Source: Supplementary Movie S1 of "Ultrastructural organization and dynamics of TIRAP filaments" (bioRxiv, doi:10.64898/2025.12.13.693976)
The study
The authors examine TIRAP, a human adaptor protein in Toll-like receptor signalling, and ask how its N-terminal phosphoinositide-binding motif and membrane lipids affect its behaviour. They use purified protein, artificial membranes and cells.

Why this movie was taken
It is one of a set of cell-free experiments comparing two membrane compositions (DOPC alone, or DOPC with 5 mol% PIP2) and two protein concentrations (1 or 10 µM). Here the membrane is a glass-supported lipid bilayer of neutral DOPC without PIP2, and the protein is at 1 µM, the lower concentration. Recombinant His6-tagged full-length human TIRAP, labelled with 100 nM of the dye Dy547-trisNTA, was applied to the bilayer and imaged by TIRF microscopy (561 nm excitation) at 37°C. Single panel; blue is a display colour for the Dy547 signal, reporting labelled TIRAP at or near the membrane. Recorded at 1 frame per second and binned by 50 frames; elapsed time is printed, 0 s to 150 s in the usable frames. Whether display brightness scaling is constant is not stated. Scale bar 2 µm.

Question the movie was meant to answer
How do the amount and distribution of labelled TIRAP at a neutral DOPC membrane change over time, if at all, at this concentration?

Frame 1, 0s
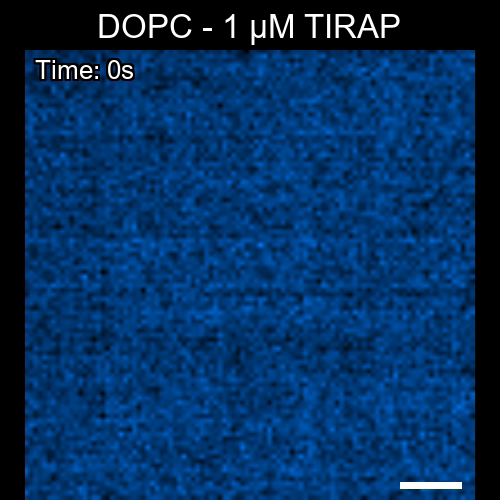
TIRAP is the adaptor that carries signals from activated Toll-like receptors such as TLR4 and TLR2 to MyD88. In cells, its N-terminal basic motif binds phosphoinositides, notably PIP2, and so places it at the plasma membrane, while its C-terminal TIR domain docks with other TIR domains. In other work, the isolated TIR domain of TIRAP (also called MAL) forms filaments spontaneously in vitro (PMC8110528), so membrane recruitment could promote assembly by concentrating the protein. Here the system is stripped to full-length TIRAP over a bilayer of DOPC, a zwitterionic lipid with no net charge and no PIP2 headgroup for the motif to grip. The experiment asks whether 1 µM protein accumulates or clusters without that lipid cue. Dye is at 100 nM, so at most about a tenth of the TIRAP molecules carry it if each binds one.

At 0 s, TIRAP shows no organisation at the membrane: no puncta, patches or filaments stand out. The even glow is mostly stretched noise and camera background, so it is not evidence of dispersed TIRAP. Any protein that is dissolved above the bilayer, moving fast on it or held in small oligomers would be hidden here, because TIRF also excites dye in the thin layer of fluid above the membrane and this image is very noisy. Bright, stable TIRAP assemblies are therefore absent, while dim ones cannot be ruled out.

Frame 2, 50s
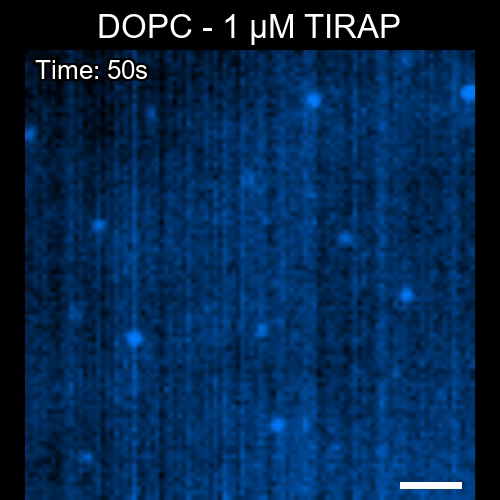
By 50 s TIRAP has probably begun to settle on the DOPC bilayer: roughly a dozen compact, well-separated Dy547 spots have appeared. If they are TIRAP, small amounts of protein can reach this membrane without PIP2, but sparsely, with no patches or filaments. The noisy 0 s image could have hidden any one of these spots, but together their positions gave far less signal then, so most of the gain is probably real. Each clear spot is about 0.4 µm wide, close to the optical resolution limit, so its size does not reveal how many molecules it holds. Their unequal brightness could reflect different dye numbers or dwell times.

Staying compact through 50-frame binning suggests the particles hardly move, since single proteins on a fluid bilayer would blur out. They are probably small oligomers or aggregates that landed from solution, or protein caught at bilayer defects or exposed glass; dye aggregates are also possible. Assembly on the membrane itself cannot be distinguished from landing here.

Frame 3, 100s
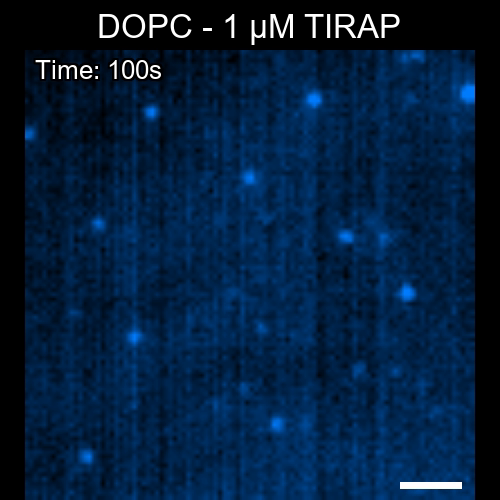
The labelled particles stay anchored, grow brighter and are joined by about eight fainter ones, so accumulation at the DOPC bilayer continues but remains sparse. All the clear spots seen at 50 s are still in place at 100 s, apart from a shared shift of under 0.1 µm that looks like stage drift. A protein diffusing freely in fluid DOPC would travel micrometres in this time, so these particles are probably held at defects or exposed glass, or are aggregates stuck to the surface.

Two spots in the upper half that were faint at 50 s are now among the bright ones. Judged against the camera's fixed background pattern, which allows for the changed display scaling, nearly every established particle has brightened, typically by about 1.5- to 2-fold, and none has clearly dimmed. Brightening could mean that more labelled TIRAP is joining existing clusters or that dye is still binding their His-tags. Equally, a particle that landed late in the previous 50-frame bin would have looked dim there and reach full brightness now.

The particles neither spread nor merge into patches or filaments. The darker background is mainly display scaling, so it does not show protein leaving.

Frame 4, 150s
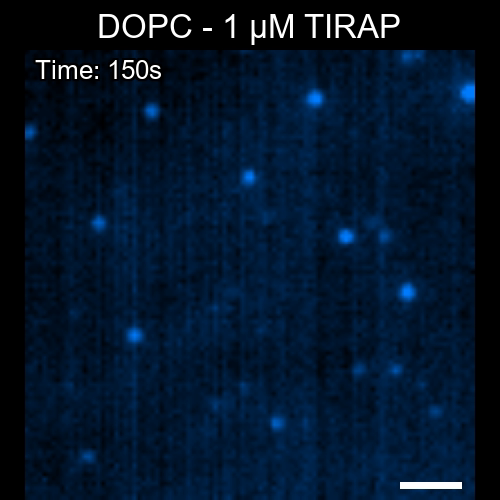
Few further particles settle on the DOPC bilayer, but those already there seem to keep gaining labelled TIRAP. No new bright particle has landed by 150 s, and the count stays near two dozen over about 210 µm². Several faint particles hinted at by 100 s are clearer, including three near the lower right, one beside a bright particle on the right and one at the top edge. Nearly every established particle holds its place and, measured against the camera's fixed pattern to allow for rescaling, most have brightened by about 1.2- to 1.8-fold. The exceptions are one faint particle near the centre, which has truly faded, as expected from bleaching, dye leaving its His-tag or protein detaching, and one near the lower left, whose apparent dimming is mostly rescaling of a nearly constant signal.

A single late landing can brighten a particle across only one pair of bins, so particles that rose by 100 s and have risen again are probably taking up more protein or dye. A shared gain in illumination or focus could contribute, because so many rise together. Any growth remains below optical resolution: the particles stay about 0.4 µm wide and separate, with no elongation into filaments.

Without PIP2, 1 µM TIRAP thus shows sparse, immobile attachment over 150 s. Whether PIP2 changes this cannot be read from this membrane.

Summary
TIRAP links activated Toll-like receptors to MyD88. In other work, its N-terminal basic motif holds it at PIP2-containing membranes, and its isolated TIR domain forms filaments in vitro (PMC8110528). This bilayer is neutral DOPC and gives that motif no PIP2 to bind.

At 0 s no labelled particles stand out from noise. By 50 s about a dozen compact Dy547 particles sit on or near the membrane. By 100 s nearly all of them have brightened and about eight fainter ones have appeared. By 150 s no new bright particle has landed, but most established ones have brightened again once the changing display scale is allowed for; one faint particle near the centre has faded. New arrivals therefore slow after 100 s, while signal per particle probably still rises.

Apart from a slight shared drift, the particles stay put, and none spreads or merges into patches or filaments. They are probably TIRAP oligomers or aggregates stuck to the surface, or protein held at bilayer defects. The movie does not show whether they formed on the membrane or in solution, or how many molecules each contains.

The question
At 1 µM on DOPC, labelled TIRAP changes from no detectable particles (0 s) to roughly a dozen (50 s), then about two dozen including faint ones (100 and 150 s). Coverage is about 0.1 particle per µm², and the distribution remains scattered, punctate and static while particles brighten.

The movie answers the question partly. The sparse pattern is clear at 50, 100 and 150 s. The total amount is not: brightness is rescaled in every frame, so the darkening background is not protein loss, and relative brightness rests on the camera's stripe pattern being constant. Diffuse or very mobile protein would be missed. The 0 s frame is much noisier, so single dim particles could hide there, although the later particle sites together were clearly weaker then.

The companion movies place this result. At 1 µM with 5% PIP2, the bilayer carries several times more puncta, many already visible by 50 s. At 10 µM on DOPC without PIP2, puncta lengthen into filaments from about 100–150 s. So PIP2 appears to raise attachment, but filament growth does not require it when protein is abundant. Each is one movie with its own scaling.

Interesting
First, the particles are immobile on a bilayer expected to be fluid. They could be pinned at defects or touching glass rather than bound to lipid. I am fairly sure they do not move, but unsure why. FRAP of a lipid dye, single-particle tracking and imaging of a bilayer-defect marker would test this.

Second, most particles brighten across two successive intervals, which one late landing cannot explain, while a faint one near the centre fades. Slow recruitment to existing particles followed by loss or bleaching would fit, and at 10 µM similar puncta do grow into filaments, so these could be seeds held below a growth threshold. A shared change in focus or illumination is the main alternative; my confidence is moderate to low. Unbinned movies with constant scaling, step-counting and varied laser exposure would separate these.

Third, arrival slows between 100 and 150 s although most of the membrane remains empty. This pause is brief: later frames of the same recording, to 400 s, show further particles appearing, so neither sticky sites nor the supply of protein had run out. Arrivals may simply be rare and irregular. Pre-clearing the protein by ultracentrifugation, adding fresh protein late, and dye-only or tagless-protein controls would help.

